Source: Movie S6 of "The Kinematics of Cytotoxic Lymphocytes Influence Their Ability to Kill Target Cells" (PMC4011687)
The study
The authors co-culture primary mouse CD8+ T cells with primary mouse skin keratinocytes, film them for about 30 h, and use software to measure T cell movement, attachment and cell death.

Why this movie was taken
It is the tracked version of Movie S5. EGFP+ OT-1 CD8+ T cells, whose receptor recognises the ovalbumin peptide SIINFEKL, were added to keratinocytes loaded with that peptide; co-cultures without peptide were the comparison. The captions of neighbouring movies are partly inconsistent, so the peptide condition rests on this movie's caption and the main text. Green is EGFP in the T cells. The keratinocytes carry no green label, and the red caspase-3 (apoptosis) dye used in the assay is not evident in the two frames seen. Lines are software tracks with 20-frame tails, colour-coded by displacement; no colour key is given. Single panel, scale bar 50 µm. The printed clock (h:min:s) runs from 0:00:00 to 30:01:26 over 108 frames, about 17 min per frame if evenly spaced.

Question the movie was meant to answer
How do T cells move, and how far do they travel, among keratinocytes loaded with their peptide?

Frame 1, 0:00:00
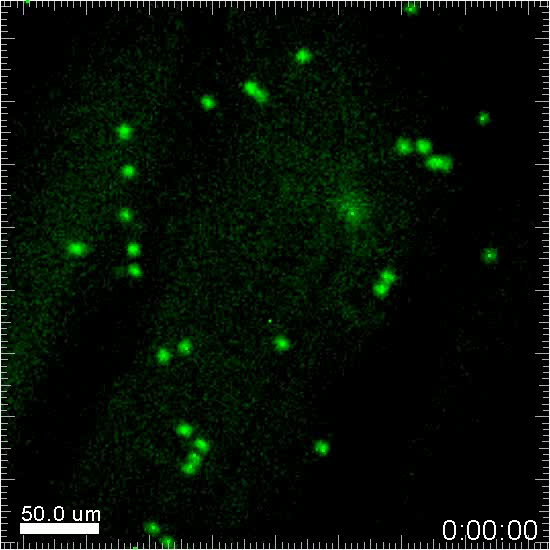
This co-culture pairs OT-1 CD8+ T cells, which carry EGFP, with unlabelled skin keratinocytes displaying the ovalbumin peptide SIINFEKL on MHC class I (H-2Kb). A CD8+ T cell normally crawls over potential targets, sampling their surfaces. When its receptor binds the right peptide–MHC, calcium signalling and integrin adhesion act as a stop signal, and the cell forms a synapse through which it can deliver perforin and granzymes, driving the target into caspase-dependent apoptosis. In related co-cultures, T cells lacking perforin made many attachments under an hour without killing, whereas killers of keratinocytes stayed attached for many hours [PMC5814191], so the experiment asks how far T cells still travel when the keratinocytes around them present their antigen.

At the start, nearly all the T cells are compact and rounded, under 10 µm across, without a resolved leading front or uropod; at this resolution that says little about whether they crawl. Roughly two dozen or more are scattered singly or in groups of two to four; the groups could reflect chance settling, T cell–T cell adhesion or a shared target. One diffuse cell probably lies out of focus. The broad, patchy haze is probably background light, since it spans many cell widths and outlines no cell. This rendering omits transmitted light and the caspase dye; the companion movie of the same field shows keratinocytes throughout, plus T-cell-sized bodies without EGFP. No tracks exist yet, so motility is still unknown.

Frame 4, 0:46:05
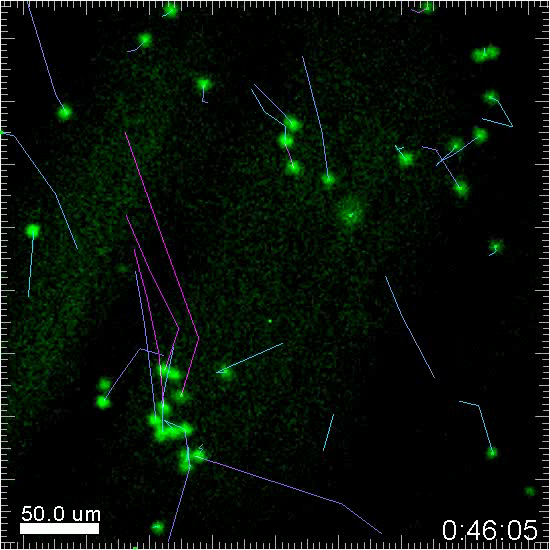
The T cells are dispersing unevenly: some move fast while others stay almost in place. Five cells that began as a loose file move the same way, the fastest going about 140 µm in the first 32 min (over 4 µm/min, within the range known for crawling T cells), then slowing. They gather around a small group that has held its position, making a cluster of roughly ten, which another T cell joins from the opposite side while one leaves it. Shared guidance is a plausible cause: an antigen-bearing keratinocyte, an edge they crawl along, or chemokines such as CCL3 and CCL4, which CD8+ T cells engaging cognate targets release to recruit others in tumour cultures [PMC7669268].

Opposed movements and a stationary out-of-focus cell rule out stage drift. Local passive drift remains possible: in the companion transmitted-light movie, two T-cell-sized bodies without EGFP seem to shift along the same corridor, although others beside it stay put. Gaps of about 15 min make some identities uncertain. Slow cells near other T cells may be antigen-arrested, but this rendering shows no contact or killing.

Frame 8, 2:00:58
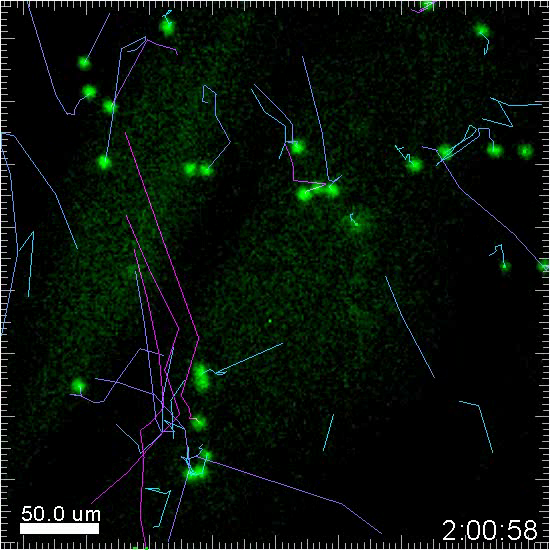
The gathering proves temporary: within about an hour the T cells that converged have mostly scattered again, while a few remain nearly arrested. Several head away in diverging directions and leave the field, some at roughly 2 µm/min, which argues against a uniform flow and weakens the idea of a lasting chemoattractant source. Three cells at the far end of the former cluster stay together, and another from the cluster meets a slow neighbour beside it.

The cell that earlier covered about 140 µm in 32 min now shifts only about 20 µm in 75 min. Such a switch fits a stop signal triggered by peptide–MHC, but adhesion or a physical obstacle could also hold it. Proximity to other T cells is a poor sign of arrest, contrary to my earlier hint, since elsewhere two adjacent cells migrate together for tens of micrometres. Fewer T cells remain in view; some crossed the edge, but others vanished between frames, so detachment or death cannot be excluded.

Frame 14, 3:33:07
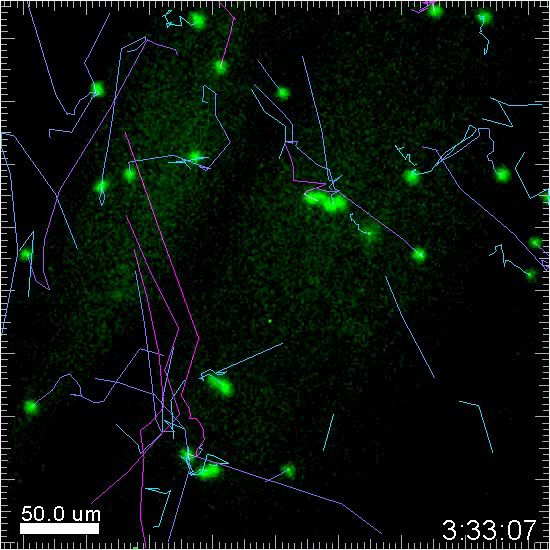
The T cells now alternate between short runs and long pauses, and their contacts with one another form and dissolve. One crosses about 60 µm in 16 min, then slows step by step. Near the centre, another covers roughly 40–50 µm, then stays almost fixed for the last half hour. Its track starts at the central group, but that group still holds four cells while the pair beside it has lost one, so the software probably switched identities.

Four cells draw together in that central group and remain, creeping only about 10 µm. In the companion transmitted-light movie they rest against one keratinocyte-sized body, which makes a shared target plausible, though T cell–T cell adhesion fits too. At the persistent lower group, the formerly fast cell joins slowly and another then leaves, so a lasting group need not contain the same cells. Sustained peptide–MHC engagement could retain cells at one keratinocyte, with departures reflecting incomplete or ended synapses.

The out-of-focus cell, earlier called stationary, also shifts about 10 µm, perhaps carried by a moving keratinocyte. New T cells enter from outside, so turnover is two-way. No killing is visible.

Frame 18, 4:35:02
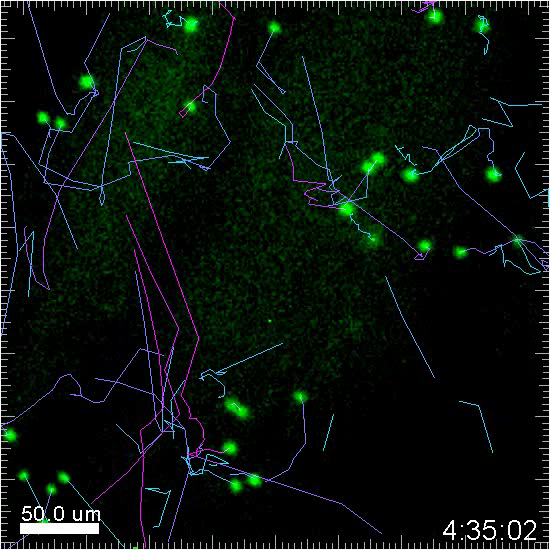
The T cells break up contact groups that looked stable, which makes the central group a temporary stop. It holds four cells at 4:03. By 4:35 a close pair has moved off about 20-30 µm, most of it in the last 16 min, and one cell clearly remains; a fourth may have left or be overlapped. This fits ended or incomplete synapses with the keratinocyte beneath them, though loosened T cell-T cell adhesion would look the same.

Toward the left, two T cells travel and turn together over roughly 90 µm, suggesting a shared path or mutual attachment. The lower trio instead loosens while shifting about 25 µm one way, and the pair above also shifts. The companion transmitted-light movie shows an unlabelled body beside the trio shifting about as far, so riding on a moving keratinocyte is more likely than independent crawling. Others hardly move, so this is not stage drift.

One T cell dims and then disappears. In the companion movie its EGFP fades among unlabelled T-cell-sized bodies that remain there, which favours death in place over departure. Several more enter at the lower left. No keratinocyte killing is visible.

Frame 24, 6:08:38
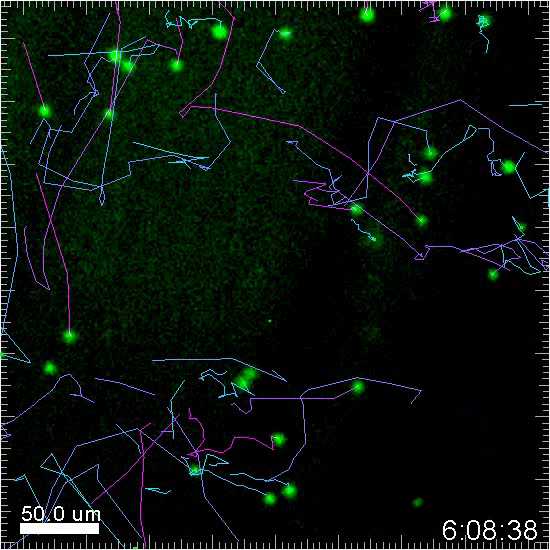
The T cells switch readily from pausing to running, so a pause of about an hour does not commit a cell to its target. One near the top barely moves until about 4:50, then runs roughly 160 µm to the right-hand group at up to 3 µm/min. The pair that left the central group splits: one cell exits the field, and the other settles beside a slow neighbour. In other systems, such restarts follow weak or ended synapses, but this rendering shows no contacts.

A second wave of T cells converges on the earlier gathering site around 5:06–5:21, then mostly scatters, leaving one behind. This revives the idea of a persistent local guide or target, which I had weakened. Nearby, a newcomer appears to replace a departing member of a pair.

The lower trio creeps another 23–30 µm in the same direction, and the unlabelled body beside it in the companion transmitted-light movie creeps with it. Shared movement of T cells and a non-T-cell neighbour fits carriage by a keratinocyte. Several slow cells shift likewise while others stay put. No killing is visible.

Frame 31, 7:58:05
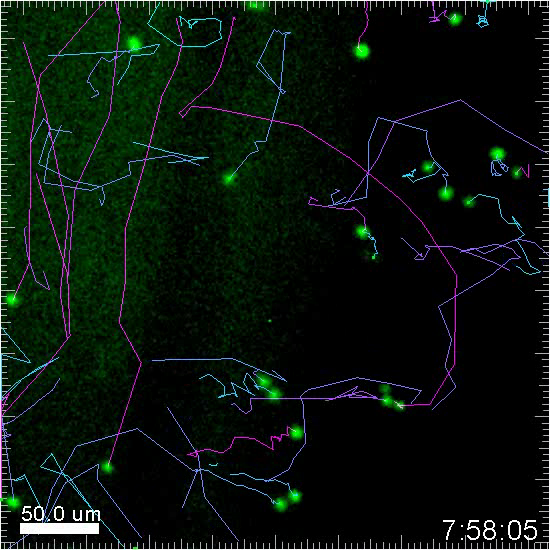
The T cells now show the clearest sign yet of following shared routes. On the left, two that start about 40 µm apart converge on one path, one of them at over 4 µm/min at first, and turn where an earlier cell turned some 45 min before, then leave. Joining and reusing a path fits guidance by keratinocyte borders or a deposited trail better than uniform flow, though local currents remain possible. Another runs about 260 µm in 110 min without a long pause, so the peptide-loaded layer does not reliably stop every passing cell, perhaps because activation, integrin adhesion or local peptide–MHC varies.

Two T cells from the right-hand group instead meet, travel together for over 100 µm and join a third, which moves toward them at the end. Local chemokine attraction or a shared target could explain this.

The lower trio keeps creeping about 5–12 µm in its earlier direction, consistent with riding a keratinocyte. The out-of-focus cell fades to a small spot, so focus loss or death is possible; no keratinocyte killing is visible.

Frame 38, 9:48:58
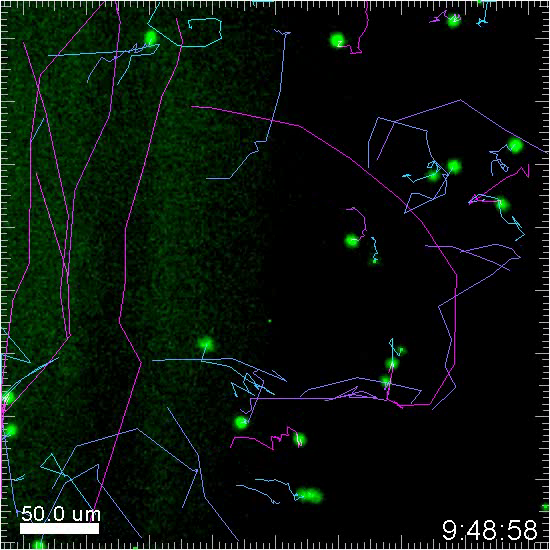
The T cells are now mostly moving slowly or locally, with no sustained long run in view. Fast cells leave the field sooner, so this may be selective loss of runners as much as more arrest by antigen.

The central pair separates around 8:29. One cell jumps about 25-30 µm in 16 min and then holds for over an hour, while its partner drifts some 45 µm the other way with pauses. That fits an ended shared contact and a new stop, perhaps on another keratinocyte. The right-hand trio instead stretches into a file, moves about 25-30 µm and stays together, so attachment or a shared path is plausible. In the upper right, one T cell strays about 30 µm, then returns beside a slow neighbour, suggesting short-range attraction or a shared target.

The lower pair creeps another 13-18 µm while its third companion barely advances. In the companion transmitted-light movie the pair now sits at one keratinocyte's narrow neck and moves with it, so carriage applies to the pair but not the third cell. One mid-field T cell shrinks from view and vanishes by 8:29. A T-cell-sized body without EGFP lies where it had been, so death is likely, though detachment is possible. No keratinocyte killing is visible.

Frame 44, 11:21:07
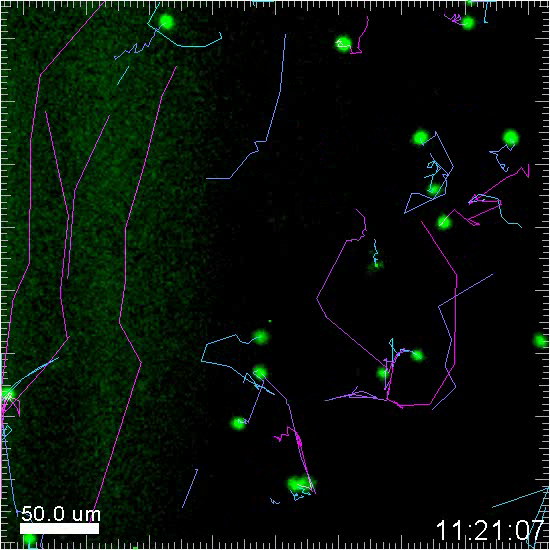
The T cells now release from several long pauses, and one probably dies. The cell that had held near the centre for over an hour runs about 40 µm in 16 min, stops, then dims and shrinks over half an hour until it vanishes by 11:06. In the companion transmitted-light movie its EGFP fades in place and T-cell-sized bodies remain there, which favours death over exit or focus loss; its track's jump to the right-hand group is probably an identity switch, since no extra cell appears there. The keratinocyte beside which it had held, once tapered, is rounded by 10:50 but not yet caspase-positive.

The lower trio breaks up: one T cell dips toward the pair, and by the end one has moved off about 50 µm to near another cell. The tracks suggest it swapped places with a pair member, but I cannot confirm this. The remaining pair shifts back slightly, as does the keratinocyte end it sits on, so carriage still fits. In the upper right, neighbours separate from about 15 to 35 µm, as if a shared contact ended.

The out-of-focus cell persists as haze around a small spot, so its fading was not a clear disappearance. No keratinocyte killing is visible.

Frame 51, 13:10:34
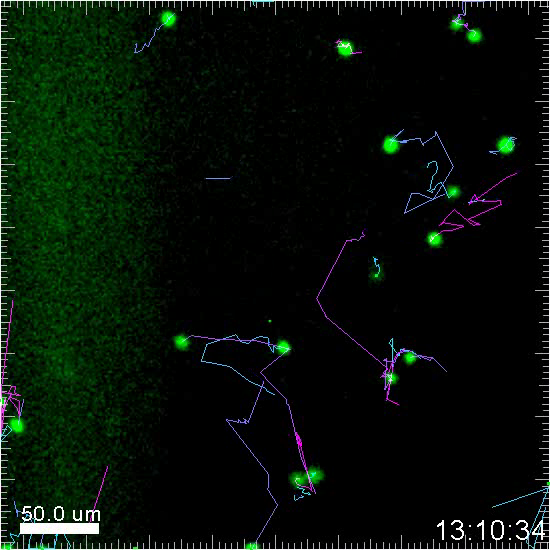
While the T cells pair briefly and many wander only within about 20 µm, the first clear keratinocyte death occurs among them. This rendering hides it, but the companion movie of the same field shows the mid-field keratinocyte, rounded since 10:50, turning caspase-positive between 11:52 and 12:08. The earlier central T cells had gathered against it, yet none with EGFP is within about 60 µm now, so a hit delivered earlier is plausible but unproven. The flat keratinocyte beside the lower pair also starts to gain caspase signal, faintly.

The cell that left the lower trio closes on its new neighbour by 11:36; they stay about 15 µm apart until at least 12:08, then one runs some 55-65 µm away and slows. The tracks say the newcomer left, but an identity switch is possible. An encounter of half an hour to an hour fits sampling or a short-lived synapse, though T cell-T cell adhesion fits too.

Another runs about 45 µm in 16 min to the persistent lower pair, then moves past, so proximity alone does not capture it. It is missing at 12:54.

One right-hand T cell strays about 20 µm and returns to its partner, and a newcomer at the top settles beside a slow cell, consistent with local retention by antigen, adhesion or chemokine.

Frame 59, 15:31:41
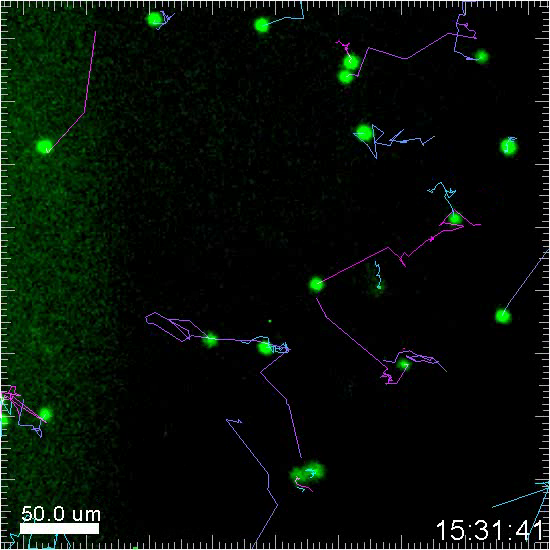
The T cells again break one contact and form another, and several newcomers run in and then slow. In the upper right, one leaves its partner, ends up roughly 60 µm away after moving at up to about 1.9 µm/min, and settles against a slow T cell, staying within about 15 µm for the last hour. Antigen on a shared keratinocyte could hold both, though T cell–T cell adhesion fits too.

The cell that ran from its neighbour goes about 25 µm farther by 13:42, then turns back close to its outward path; the neighbour shifts toward it, leaving them about 35 µm apart. This suggests a shared track or short-range attraction. Another lingers for about an hour, then runs some 50 µm in 16 min, so its stop was reversible.

The right-hand pair appears as one cell by 15:15; overlap, departure or loss are possible. The lower pair persists at the neck of its keratinocyte. In the companion caspase-dye movie, the flat keratinocyte touching that neck is now faintly positive, while the neck itself is not, so lasting attachment has not yet ended in death of the cell under the pair.

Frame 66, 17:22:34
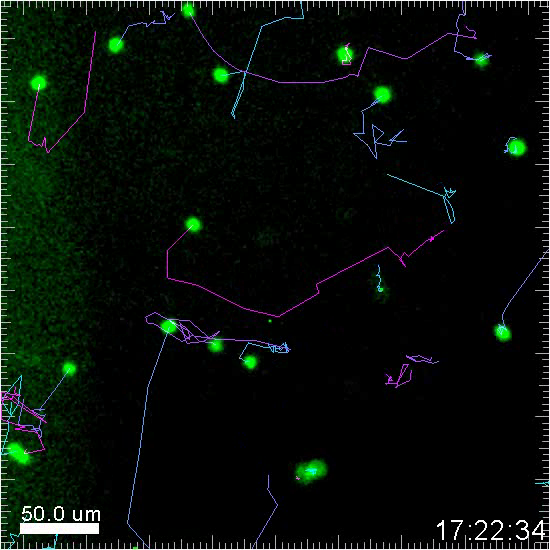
The T cells enter a more mobile spell, so the relative quiet near 9:49 did not mark lasting arrest by antigen. In the upper right, the T cell that had settled beside a slow neighbour leaves by 15:47 and travels roughly 120 µm, while its partner hardly moves. Departure of only one suggests its contact ended independently, as expected if each cell forms its own synapse. The T cell already released from an hour-long pause covers about another 140 µm.

Others reuse ground. One runs about 50 µm in 16 min, pauses for roughly half an hour or more, then retraces much of its route; another shuttles along a short stretch, which a newcomer reaches after a steady 2.7 µm/min run. Keratinocyte borders or deposited trails could guide them.

Two T cells on the right dim, shrink and vanish by 16:50. The last of the right-hand group fades in place among T-cell-sized bodies without EGFP in the companion transmitted-light movie, so it probably dies; the other's fate is unclear. The lower pair persists. Beside it, a second keratinocyte gains caspase signal between about 16:03 and 16:50 in that movie, so target death is spreading locally, though no T cell is seen to deliver it.

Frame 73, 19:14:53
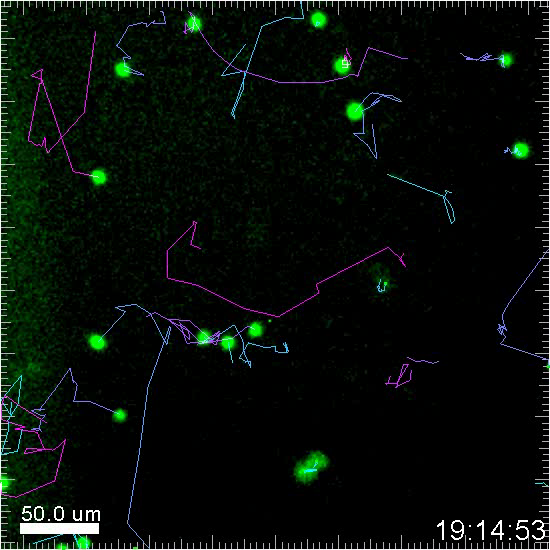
The T cells keep switching between holding and running, so even long stops stay reversible this late. The upper-left cell barely moves for over 80 min, then covers about 60 µm in 16 min (nearly 4 µm/min) and slows again. Such abrupt restarts fit a weakened or ended synapse, though obstruction or loosened adhesion would look alike.

The short stretch where T cells shuttled exchanges members. One leaves in steps, ending about 50 µm away, while another closes to about 12 µm from the resident cell. A mid-field cell creeps, then vanishes by 18:59 just as an extra cell appears there, so it probably ran in, 55-75 µm in 16 min, and lost its track. The resulting file of three strengthens the case for a shared route or local target. The adjoining lower-left cells separate within 16 min.

The lower pair stays put, but both cells now look blurred, perhaps because they sit above the focal plane on the keratinocyte. In the companion caspase-dye movie a spindle-shaped keratinocyte near the slow T cells at the top begins to gain signal after about 18:27, so retention there may reflect a real target.

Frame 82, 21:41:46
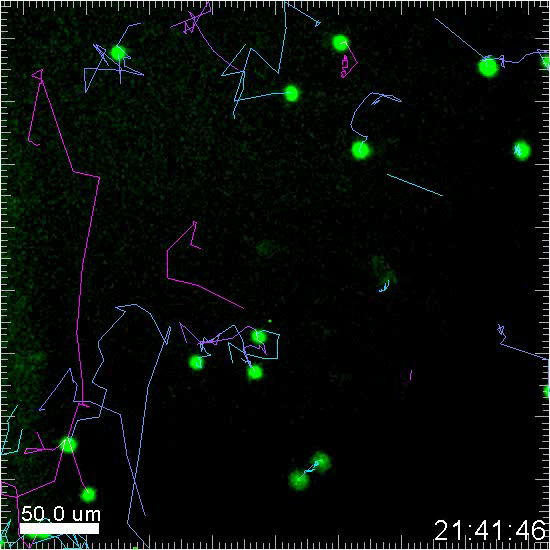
The T cells' longest-held target dies, and the pair on it begins to loosen. In the companion caspase-dye movie, the keratinocyte neck on which the lower pair has sat for at least ten hours becomes caspase-positive and shrinks between 21:09 and 21:26. In the same frame the pair spreads from about 13 toward 19 µm, still blurred. Long attachment before death is typical of keratinocyte killing in related co-cultures [PMC5814191], though delivery of the lethal hit is not shown.

Elsewhere the T cells give the clearest leader-follower sequence so far. The upper-left runner covers about 135 µm by 20:04 at up to roughly 3.5 µm/min, slows within about 12 µm of another T cell, and holds until at least 20:53. It then moves on about 55 µm, and the neighbour passes through the same spot and takes up its path. Keratinocyte borders or a deposited trail could guide both, though attraction between the T cells fits too.

In the upper right, a T cell confined for roughly five hours shifts 20-25 µm after 20:53, so even its prolonged hold was not permanent. A newcomer settles where another slow cell had just left, consistent with a local site of adhesion or antigen. The file of three loosens, but its two right-hand cells stay within about 25 µm, as if sharing a target.

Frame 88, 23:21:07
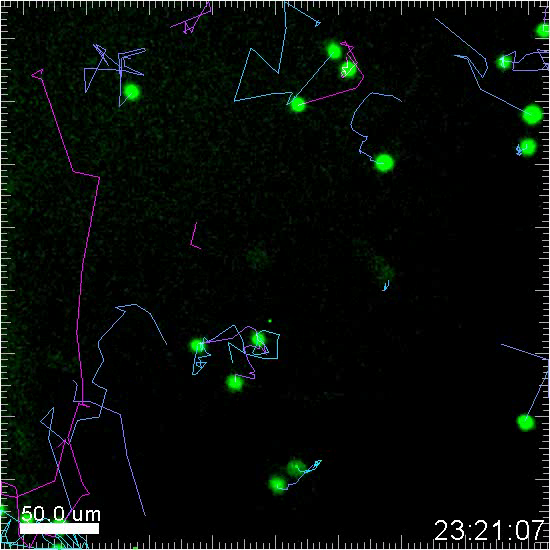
The T cells keep exploring in short excursions and reversals, and one long-range contact looks newly made. In the upper right, a T cell moves about 20 µm one way and turns back by 22:48. It then accelerates, covering nearly 40 µm in the last 16 min, and stops being alone about 20 µm from the slow neighbour. A newcomer comes to rest near the ground it left, again consistent with a favoured local site, whether from antigen, adhesion or keratinocyte borders.

The lower-left follower first backtracks about 20 µm, then takes over an hour to travel some 65 µm to the crowd at the edge, where the leader also went. That supports a shared destination more than strict trail-following.

At the top, three T cells stand where two were. The crossed tracks there are probably an identity switch caused by a newcomer.

The lower pair shifts 13–16 µm in parallel, and one cell looks sharper, so it is not steadily leaving focus. In the companion movie the pair moves along the caspase-positive keratinocyte as it contracts, so its shrinkage could be carrying them; both T cells stay beside the dead target for now. The file of three persists loosely.

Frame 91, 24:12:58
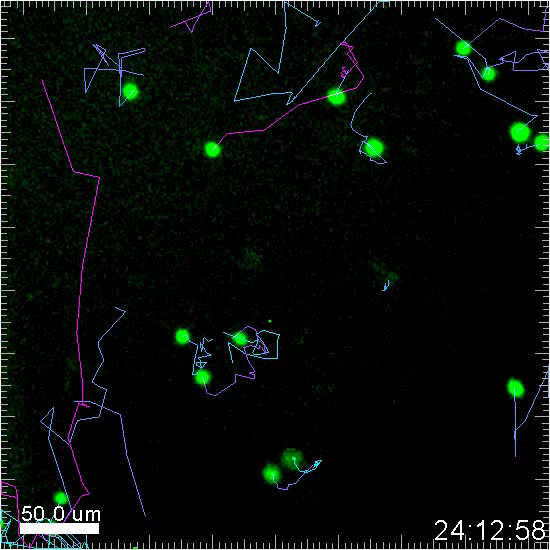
The T cells dissolve one contact group and tighten another. The top trio breaks up within 17 min: one cell leaves across the upper edge, one runs about 65 µm away over the whole interval, slowing as it goes, and one shifts some 15 µm and stops on the runner's earlier path. Such short meetings fit sampling of keratinocytes more than stable synapses. At the right edge, by contrast, the cell that had just arrived closes to about 15 µm from its slow neighbour and both then nearly hold, so a shared antigen-bearing target or T cell–T cell adhesion could be retaining them.

Reuse of ground continues. A second newcomer, speeding up at the end, reaches the upper-right stretch used earlier, and the lower-right cell reverses along its own line, covering roughly 43 µm in 17 min. Keratinocyte borders or deposited trails could guide both.

The lower pair again shifts 7–8 µm in parallel, as expected if attached to or carried by the same keratinocyte, which is already caspase-positive in the companion movie. Target death therefore has not released them at once.

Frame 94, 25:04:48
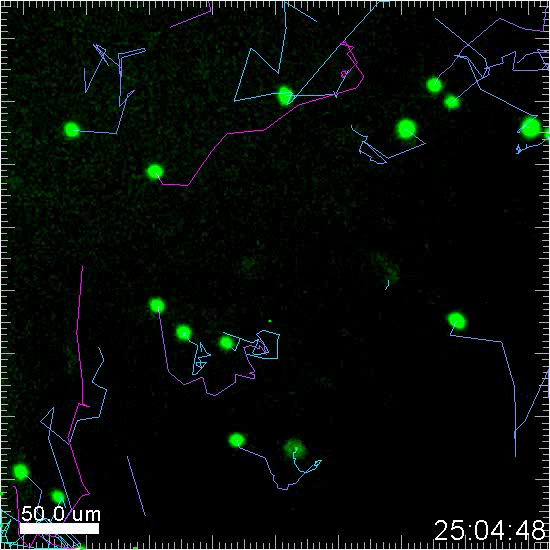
The T cells undergo a burst of release, and even the longest-lasting pairing comes apart. The lower pair, together since about 11:21 though perhaps not always as the same two cells, starts about 15 µm apart. One member moves about 17-18 µm between 24:30 and 24:47 and the gap settles near 37 µm. Its blurred partner barely shifts. The companion movie showed their keratinocyte becoming caspase-positive about three hours before, so one T cell is leaving a dead target while the other stays on it; each contact ends independently.

Other pauses end too. The cell that had stopped on the runner's path holds for about 35 min, then moves some 33 µm, while the runner slows. The lower-right cell covers over 60 µm at nearly 2 µm/min, then slows and turns.

In the upper right, two T cells travel the same way and close from about 22 to 15 µm as a third approaches, consistent with a shared guide or local attraction. The file of three also rearranges: one cell either runs about 42 µm past its neighbour, as tracked, or both advance about 25 µm. In the companion movie another keratinocyte, near where the runner slows, is clearly caspase-positive by 25:05; no T cell can be tied to its death.

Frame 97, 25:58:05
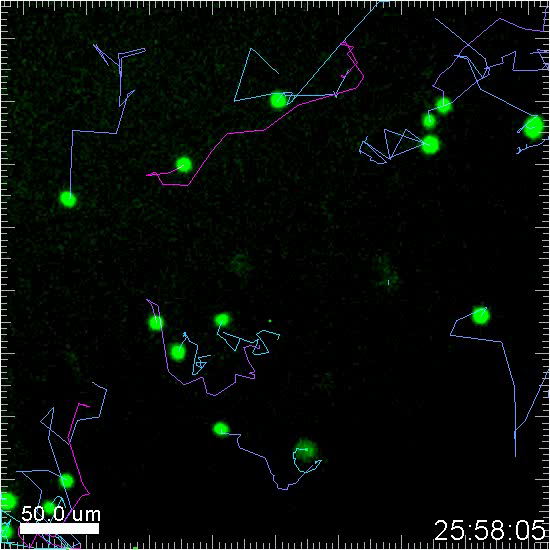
The T cells mostly shift from running to searching or holding, while three draw together in the upper right. The approaching pair there keeps about 14-15 µm apart as it travels toward a third cell. That cell does not go straight to them: it shuttles over roughly 20 µm twice, then moves about 30 µm in the last 17 min to stop some 15 µm from the nearer one, close to ground it had already visited. Local search around a favoured site, such as an antigen-bearing keratinocyte, fits, as does short-range attraction between T cells.

Other runs end differently. The upper-left cell covers about 33 µm in 17 min, then nearly stops; the lower-right one advances 21 µm and holds. The long-distance runner reverses and backtracks about 25 µm, so slowing can mean turning rather than antigen arrest.

The former lower pair moves apart to about 55 µm in opposite directions: one T cell leaves the caspase-positive keratinocyte seen in the companion movie, while the blurred one stays beside it. Two of the file of three shift about 12 µm in parallel while the third goes the other way.

